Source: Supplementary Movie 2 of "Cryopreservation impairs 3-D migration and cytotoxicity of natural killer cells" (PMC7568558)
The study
The authors expand human NK cells for 14 days from donor blood mononuclear cells, use them fresh or after freezing and thawing, and measure their movement and tumor cell killing, including in 3-D collagen gels.

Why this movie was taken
It illustrates the 3-D motility assay and automated cell tracking. Freshly expanded (never refrozen) NK cells are embedded in collagen, without target cells according to the description; the expanded population also contains some other cell types. Imaging is unstained bright field, 10x objective. Each frame is a maximum intensity projection of a z-scan through a gel about 1 mm thick, so depth is lost and cells at different heights can appear to overlap. Top panel: projection alone. Bottom panel: same field with the output of the neural network used for tracking; cyan circles appear to mark detected cell positions (colour not explained in the text). One frame every 30 s; printed clock (h:mm:ss) runs from 0:01:00 to 0:28:30. Scale bar 50 µm.

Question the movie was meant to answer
Do individual NK cells move within the gel, how, and can the network detect and follow them?

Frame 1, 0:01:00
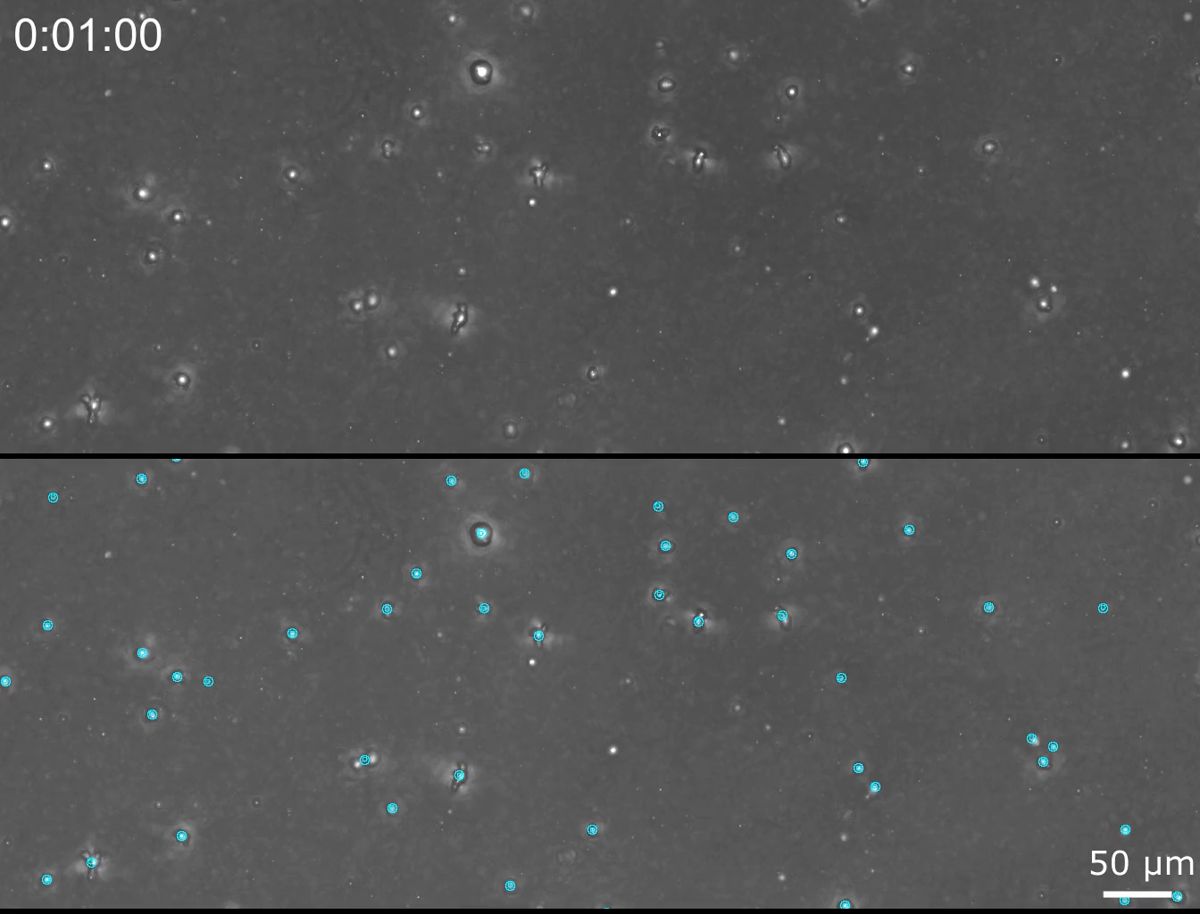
The system is a sparse population of human NK cells, expanded for 14 days and suspended in a collagen fibre network without intended target cells, so any movement should reflect their own searching rather than an attack. In other 3-D studies, lymphocytes move through collagen in an amoeboid way: actin polymerization pushes a front into the pores, actomyosin contraction pulls in the rear, and the nucleus, the stiffest part, must squeeze through with little need for matrix digestion. The experiment asks which cells do this, how fast and how persistently.

At this moment the population already looks mixed. Many cells are compact and round, suggesting they are resting, while several are elongated or irregular, roughly 20 µm long with apparent projections, as expected of polarized, probably migrating cells. One much larger round cell may be another cell type or an enlarged blast; without staining, identity stays open. Most cells stand apart, though a few lie close together, which in a projection need not mean contact.

The network marks most cell-like bodies, including irregular ones, but gives one neighbouring pair a single mark and leaves some compact bright bodies, possibly dead cells or debris, unmarked. Shape only hints at motility; later frames must show displacement.

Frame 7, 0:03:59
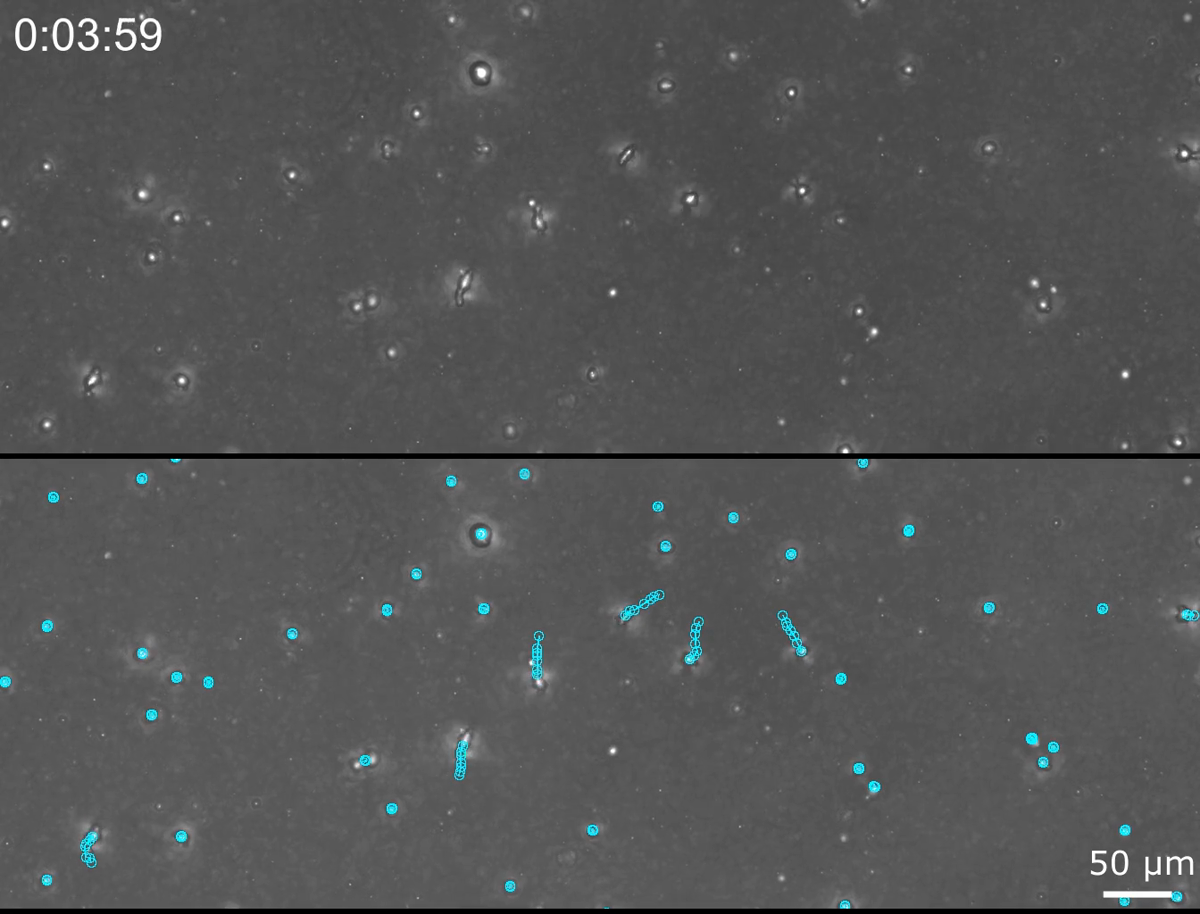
A small subset of the cells is now migrating through the collagen while most stay put. Six cells, all but one irregular or elongated at the start, travel roughly 19-35 µm in three minutes, about 6-11 µm/min in projection, and a seventh enters at the field's edge. Because immobile neighbours hold position and the movers take different headings, two of them roughly opposite to the rest, this is self-driven movement, not gel drift or a shared flow.

Migrating cells change shape as they go. One that looked compact stretches out, while two elongated ones become more compact, so a round outline alone does not mean rest. Such cycling fits amoeboid extension and rear contraction, probably actomyosin-driven. Most paths are fairly straight, though one curves, suggesting polarity lasting minutes. One mover passes the bright immobile body beside it without stopping.

The large round cell does not move. The network's chained marks follow the movers continuously, including through these shape changes.

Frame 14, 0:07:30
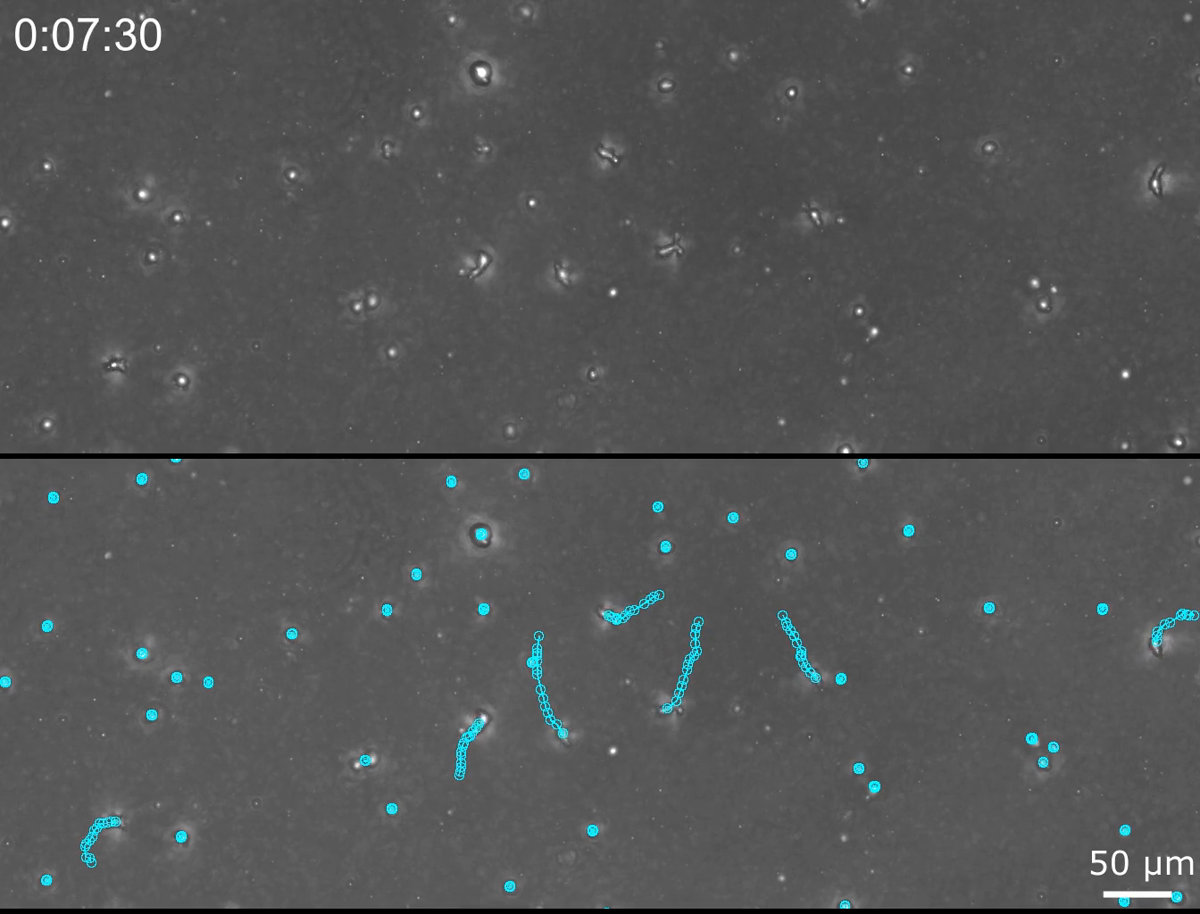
The same seven cells keep migrating, and none of the stationary ones has joined them, so the motile fraction looks like a stable subset rather than cells taking turns over minutes. Two central cells are fastest, each covering about 40-44 µm in 3.5 minutes (about 12 µm/min); the cell from the field's edge covers about 30 µm while turning, and three others only about 20 µm.

The slower cells are held up in different ways. The uppermost central cell nearly stalls, compact, from about 0:05:00 to 0:06:30, then elongates and advances on a slightly different heading. The rightmost central cell also rounds up and pauses, from about 0:04:30 to 0:05:30, but resumes its old heading, so polarity can survive a stop. The cell left of the central group meets a small stationary body, slows to about 4 µm/min while it puts out a side branch, then by 0:07:30 is moving away along that branch. The first front was probably blocked and the rival protrusion won, although the body may lie at another depth.

The network follows the pauses and turns, and marks the bright immobile body separately once its passing neighbour has left.

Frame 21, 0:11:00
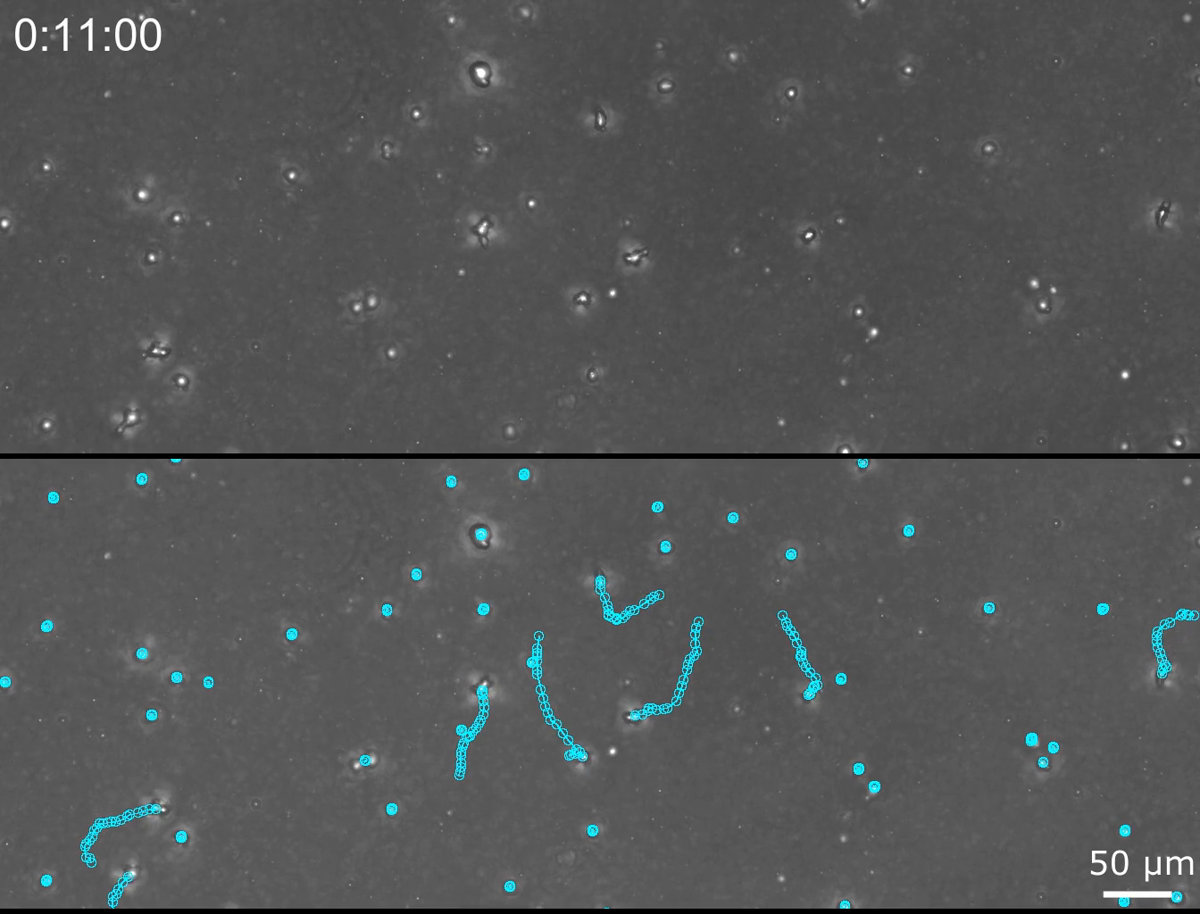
Several migrating NK cells are now re-orienting and slowing, while others hold their course and speed up. The uppermost central cell stays nearly still until about 0:08:00, swings its front sharply round, then advances along the new heading. Its central neighbour splays several projections and drops to about 4-5 µm/min around 0:09:00-0:10:00 as it turns from one straight path onto another. A third rounds up over the same minutes before moving on, and the rightmost central cell, compact, curves and gains only about 15 µm. Meanwhile the lower-left mover stretches into a spindle and runs about 33 µm (9-10 µm/min), and the cell left of the central group covers about 26 µm.

Dendritic cells at a junction push protrusions into several paths and retract all but one (PMC7265309); here a blocked pore or rival protrusion probably redirects the turning cells in the same way. The turns share no direction, which argues against a common attractant.

An eighth motile cell appears at the field's edge at about 0:08:00 and moves at roughly 10 µm/min. The residents still have not joined. The large round cell, without moving, now bulges a small lobe on one side: either a protrusion without traction or a small body emerging from over or under it.

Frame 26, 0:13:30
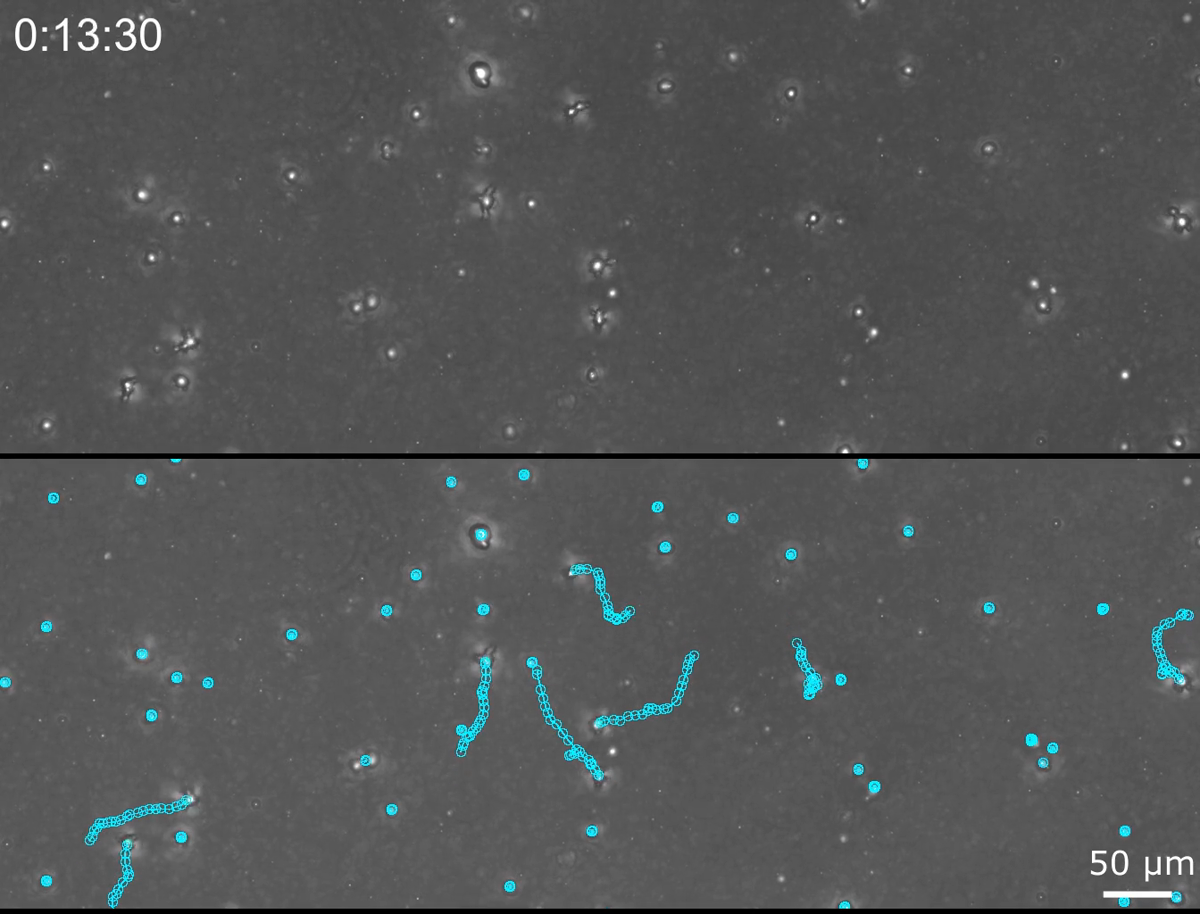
The motile NK cells are moving in bouts, alternating runs with slow phases and turns. Human NK cells in another collagen assay likewise alternated between migration arrest and movement (PMC6650390). The cell left of the central group advances roughly 13 µm between 0:11:30 and 0:12:30, then slows, with irregular projections. It has probably pushed through a gap and is probing for the next, although movement in depth would also look like slowing.

The slowdown at 0:11:00 was not lasting for every cell. One central cell runs straight at about 11 µm/min, and the one that had stalled resumes roughly its former heading at 7-8 µm/min, suggesting that polarity can survive a pause. Others re-polarize: the uppermost central cell turns sharply again after about 0:12:00, and the edge cell curves back toward where it entered. The rightmost central cell reverses outright, retracing about 13 µm of the ground it had gained, so its front and rear have probably exchanged roles.

The lower-left mover passes a stationary cell without stopping, and the residents remain immobile. Older marks now drop off, so trail length no longer shows total path.

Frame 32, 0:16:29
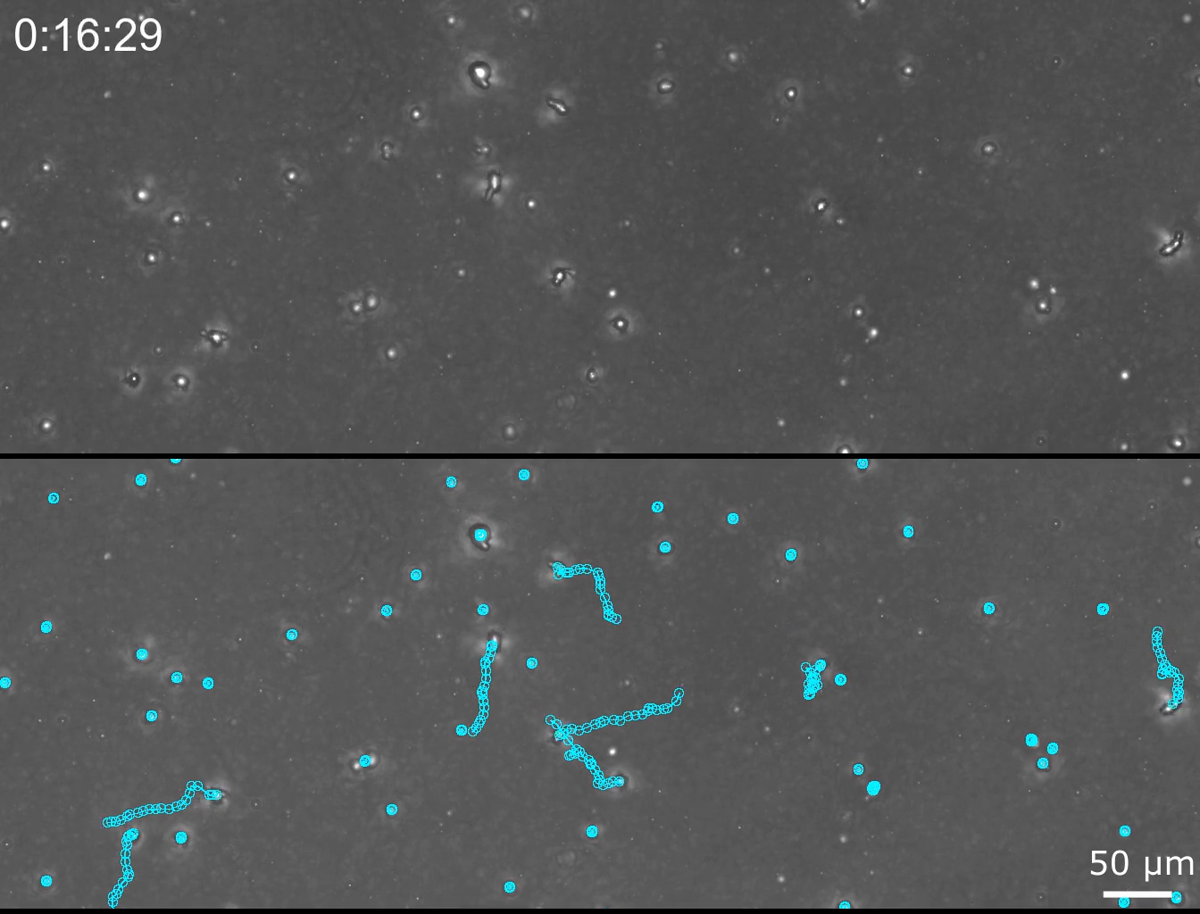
The eight motile NK cells remain out of step. One central cell runs nearly straight at about 9-10 µm/min, while the other seven make about 10-23 µm of net progress in three minutes as they pause or turn. This asynchrony points to local pore geometry and each cell's own polarity cycle rather than a shared signal.

A pause comes before a turn in one cell but not in another. The runner's central neighbour advances only slowly until about 0:15:00, then sets off on a new heading, probably as a rival protrusion takes over. The upper lower-left mover swings sharply off its course, splays several projections at about 0:15:00 and swings again, yet keeps covering about 10 µm/min along its path. The latest arrival, at lower left, gains only about 10 µm and is now compact, but earlier cells resumed from this state. The edge cell turns away from its entry side and stretches out, so its earlier curve was not an exit.

The runner crosses its neighbour's old path without following it, so there is no sign that it uses that route as a ready-made channel, though the two may lie at different depths. The residents stay put, but the lobe on the large round cell has lengthened.

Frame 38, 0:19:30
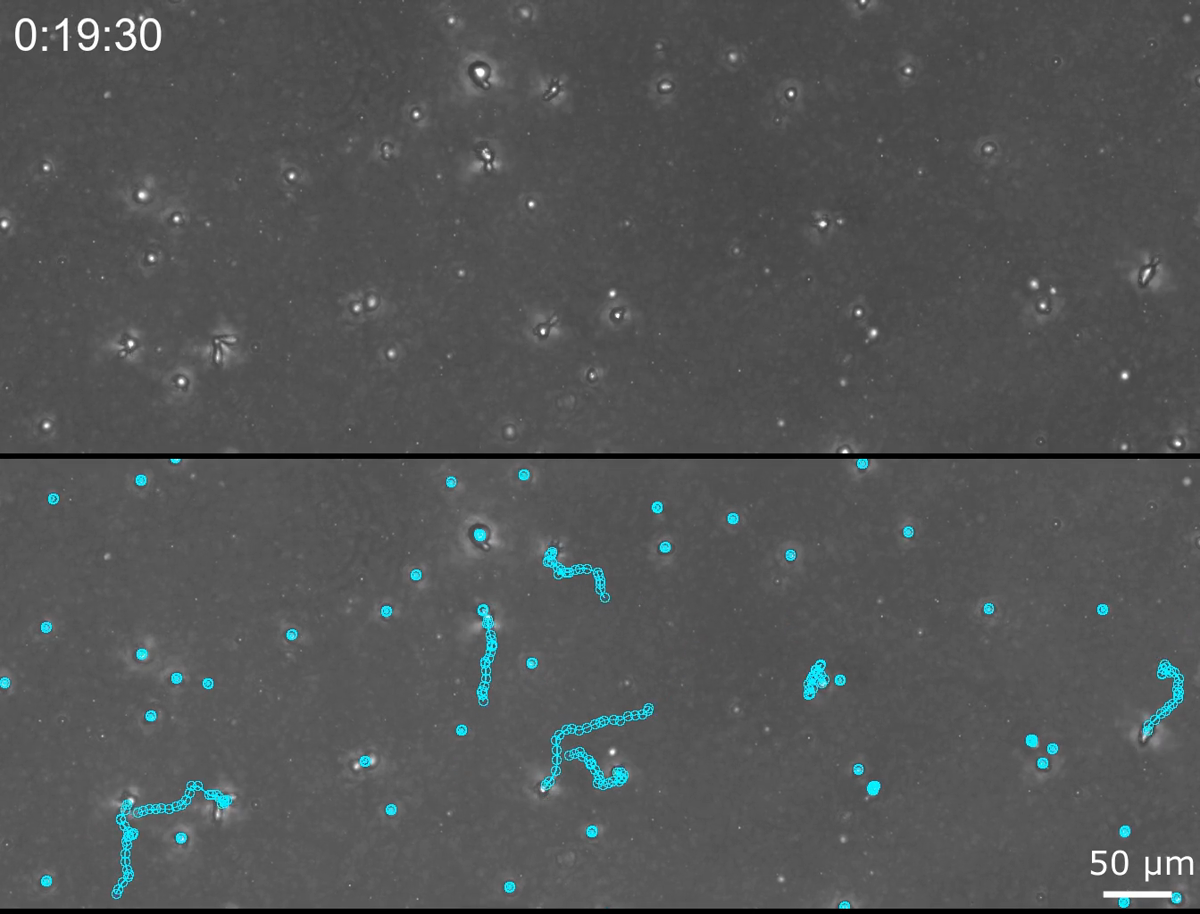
The motile NK cells have traded roles again, so fast and slow look like temporary states rather than fixed cell types. The runner turns roughly 90° without stopping, splaying several projections at about 0:17:30 before one leads, and speeds up to about 13-14 µm/min. A new front therefore probably took over while contraction continued, another turn made without a pause. Its neighbour now stalls, compact.

The latest arrival leaves its compact state and advances about 25 µm, again showing that rounding is reversible. The uppermost central cell rounds up at about 0:18:30, then redirects. The edge cell elongates along its heading and covers about 28 µm. By contrast, the upper lower-left mover splays into a fork and gains only about 11 µm, consistent with rival protrusions pulling against each other, while the rightmost central cell still shuttles in place.

The cell left of the central group advances about 20 µm until it overlaps a small stationary body. Contact is possible but unproven in projection, and their tracks now meet, testing the network's ability to separate them. The residents stay put.

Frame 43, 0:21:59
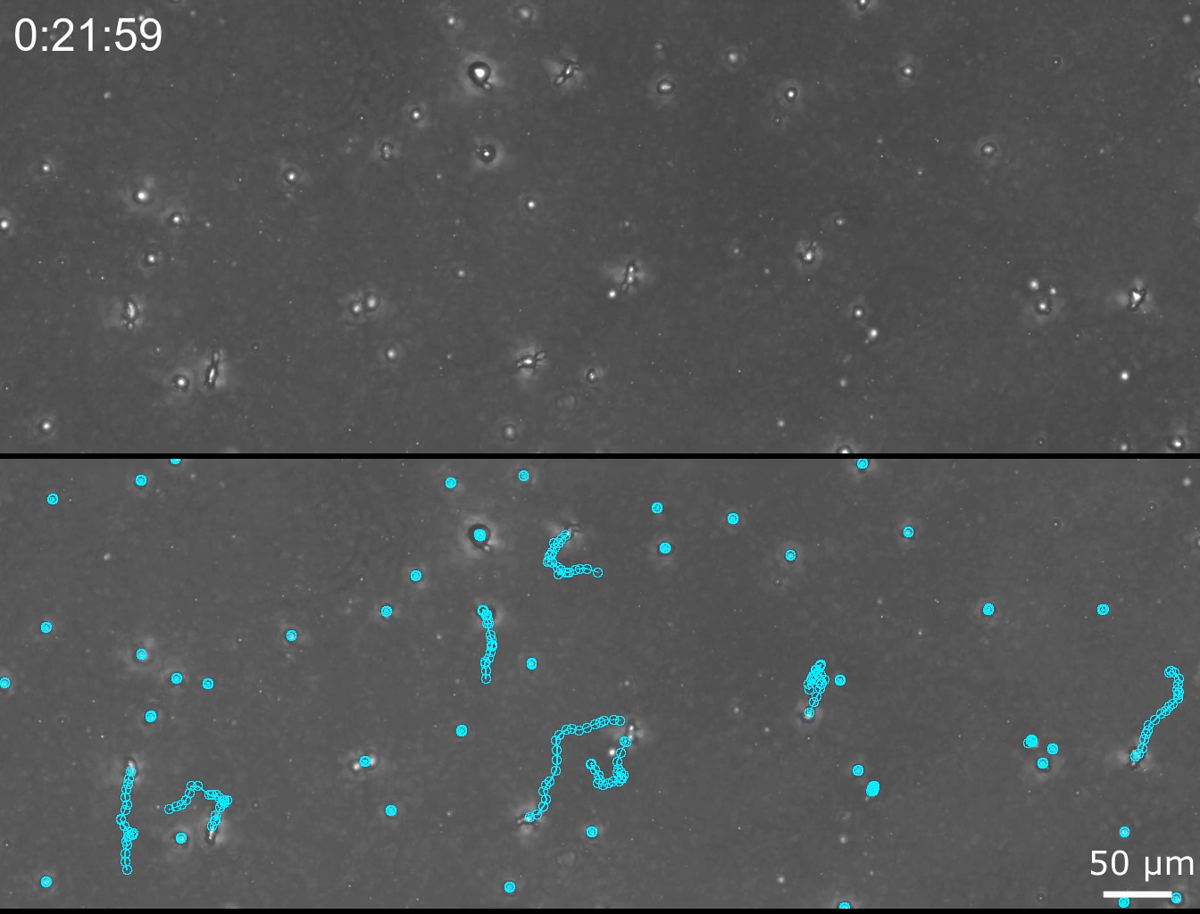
Most stalled NK cells have escaped, so seven of the eight motile cells now advance about 14-30 µm in 2.5 minutes. The forked lower-left mover gives the clearest view of how: one branch withdraws, the cell becomes a single spindle, and it advances about 15 µm in the direction of its former lower branch. This supports the idea that rival protrusions hold a cell back until one wins. In dendritic cells, local actomyosin contraction under microtubule control retracts the losing branches (PMC7265309); a similar process is probable here but unlabelled.

The rightmost central cell finally leaves the spot where it had shuttled for minutes, travelling about 24 µm, so confinement was also temporary. The runner's neighbour remains stalled until about 0:20:00, then stretches, passes the bright immobile body and reaches the runner's old route in projection; whether it follows that route is not yet clear. The runner keeps about 10 µm/min.

Only the cell left of the central group stays put, now round and overlapping the small body; contact or a simple pause could explain this. Headings still differ, and the residents remain immobile.

